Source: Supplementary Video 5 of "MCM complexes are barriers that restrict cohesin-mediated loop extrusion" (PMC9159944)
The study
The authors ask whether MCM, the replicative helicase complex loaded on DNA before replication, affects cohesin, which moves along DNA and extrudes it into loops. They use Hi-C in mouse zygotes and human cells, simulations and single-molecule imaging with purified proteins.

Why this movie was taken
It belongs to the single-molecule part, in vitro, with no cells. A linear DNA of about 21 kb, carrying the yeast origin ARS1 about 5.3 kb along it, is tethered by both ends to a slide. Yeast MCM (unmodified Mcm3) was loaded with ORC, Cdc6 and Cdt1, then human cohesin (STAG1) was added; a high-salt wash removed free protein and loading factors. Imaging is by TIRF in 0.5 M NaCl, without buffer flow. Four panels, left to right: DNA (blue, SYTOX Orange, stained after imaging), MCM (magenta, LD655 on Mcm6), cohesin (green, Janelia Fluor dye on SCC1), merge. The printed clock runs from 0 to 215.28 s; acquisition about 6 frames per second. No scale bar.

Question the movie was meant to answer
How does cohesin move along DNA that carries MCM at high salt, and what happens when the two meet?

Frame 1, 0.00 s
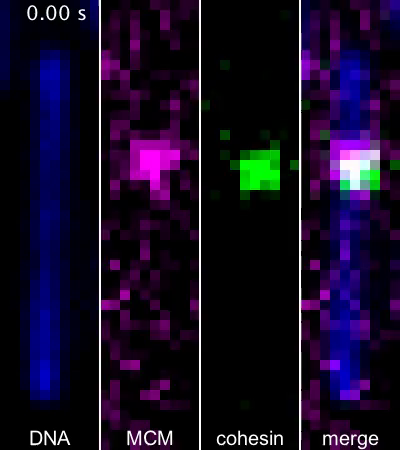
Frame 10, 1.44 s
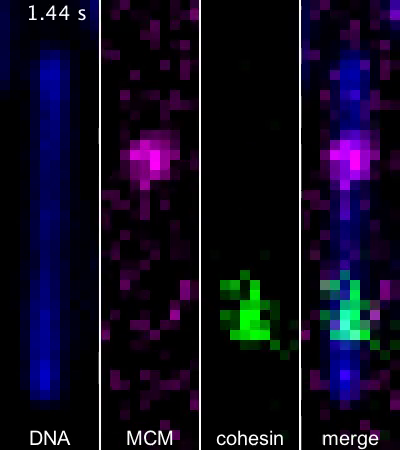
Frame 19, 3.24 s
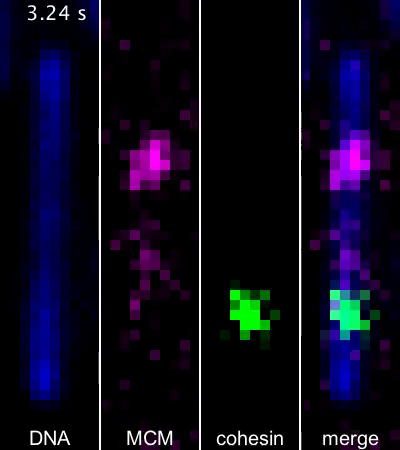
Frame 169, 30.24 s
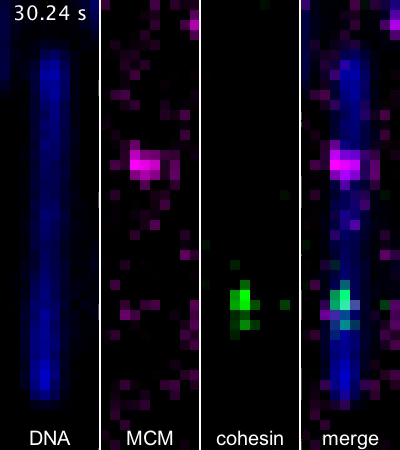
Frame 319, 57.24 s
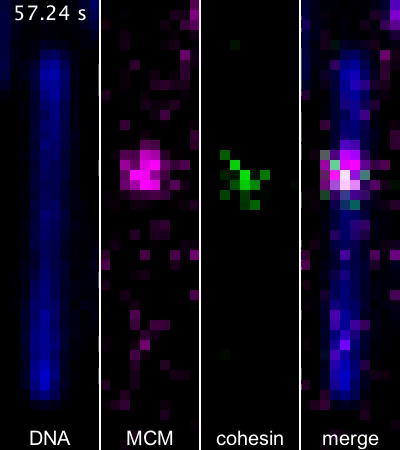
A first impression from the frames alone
One cohesin is confined to one side of MCM through about fifty approaches. Seen: cohesin covers nearly the whole long arm, from overlap with MCM to the far tether. After each of roughly fifty visits counted in the notes it is next seen on the long arm, and it is never clearly seen on the short arm. Known: the companion recording without MCM shows cohesin using the whole DNA, while another companion molecule passes MCM several times. Inference: MCM is a strong passive barrier on this molecule. With zero crossings in about fifty visits, the rule of three gives an upper bound near 6% per resolved visit. Why another molecule at the same salt leaks is unexplained; MCM copy number, single versus double hexamers, or the way cohesin entraps DNA could differ.

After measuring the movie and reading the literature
One cohesin never gets past the MCM roadblock
In this one recording a cohesin ring sliding along DNA approached a loaded MCM about fifty times in three and a half minutes and was never seen beyond it, which is the example the paper itself shows of a strong barrier.

Two tests that would settle the cause cannot be run here: this DNA was not imaged without MCM, and no inert obstacle was used. What follows concerns one molecule chosen by the authors, with a second like it in Video 2.

The observation holds. Cohesin was tracked in 600 frames 0.36 s apart. None shows it on the short arm, and its closest approach stays on the long-arm side. All of 54 visits end on the long arm; other definitions of a visit give 30 to 62. By the paper's encounter rule there are 0 bypasses in 78. Shifting the MCM position by 1 kb does not change this. Real spots moved onto the short arm were recovered 346 of 346 and 426 of 427 times, so a cohesin there would have been seen.

The controls agree. In both no-MCM movies cohesin uses the whole DNA (92 and 32 side changes). Of three other MCM movies, Video 2 is equally tight, while Videos 3 and 6, chosen to show bypass, cross 16 and 19 times.

A strong barrier at MCM is the best explanation. Many hidden crossings are unlikely, because a wall that is hard to cross is hard to recross: about 4.5 crossings would leave no trace in only 3% of simulated runs, though one or two could be missed. 'Passive' is less certain. Occupancy is even over the whole movie but favours the kilobase beside MCM in the first half and avoids it in the second. I therefore call the interpretation partly supported.

The finding is already in the paper. Extended Data Fig. 10c left is this molecule; panel e gives every molecule's bypass probability, and panel f groups molecules by MCM bleaching steps and finds no dependence. The text reports 67 of 162 molecules that never passed at lower salt. The Supplementary Information adds no single-molecule data. Earlier work showed diffusing cohesin stopped by large obstacles and by CTCF.

Why some molecules leak remains open. In Video 6 bypasses fall from 20 of 30 encounters to 3 of 8 and then 0 of 38, which no simulated constant permeability reproduced. But the MCM and cohesin signals both drop during that movie, so a change in molecule number is a plain alternative. It is one molecule, found after looking, and a lead only.

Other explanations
(1) Frequent brief crossings and returns missed between 0.36 s frames: about 3%. In a simulation with the paper's median diffusion rate, about 4.5 true crossings leave no short-arm frame in 3% of runs; about 1.4 crossings do so in 28%, so one or a few crossings cannot be excluded. The simulation is approximate: with no crossing it gives 35 visits, against 54 observed.
(2) Something other than MCM closes the short arm (surface contact, another bound protein): about 3%. The edge coincides with MCM and the DNA stain is continuous, but the decisive test, the same DNA without MCM, does not exist; MCM goes dark only in the last few seconds, and dark is not the same as gone.
(3) Display threshold hides cohesin on the short arm: under 1% (346/346 and 426/427).
(4) MCM copy number explains tight versus leaky molecules: not supported by the paper (ED Fig. 10f, P = 0.626; ED Fig. 9f, P = 0.100), although bleaching steps cannot separate a single hexamer from a double hexamer with one dye.

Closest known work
PMC9159944 (opened; the source): the same molecule, the same conclusion and the population counts; nothing in the assigned finding is left as new. Nearest other paper, PMC5167347 (opened in passages): human cohesin diffusing on DNA; 0 of 30 passed 21-nm quantum-dot EcoRI in 160 s and 41 of 56 failed to pass a single CTCF, while smaller obstacles were often passed; same confinement, different obstacles. PMC10132984 (opened in passages): CTCF blocks diffusing cohesin, one-sided confinement scored; different obstacle. PMC7619401 (opened in passages): budding yeast cohesin and the moving CMG helicase, passage in 23 of 230; active helicase instead of loaded MCM.

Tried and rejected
Unseen fast crossings (simulation); dim hidden spot (spike-in); short-arm flickers (viewed); channel misregistration (1 kb shifts); copy number (paper's ED Figs 9f, 10f). Withdrawn from my first version: that even occupancy rules out any attraction at MCM (uneven within halves), and that the Video 6 change precedes MCM bleaching (a brief excursion follows it). Simulation caveat: exposure and localisation error were assumed, visit counts are lower than observed, and with no barrier it gives a 0.63 bypass score against 0.72 in Video 4.

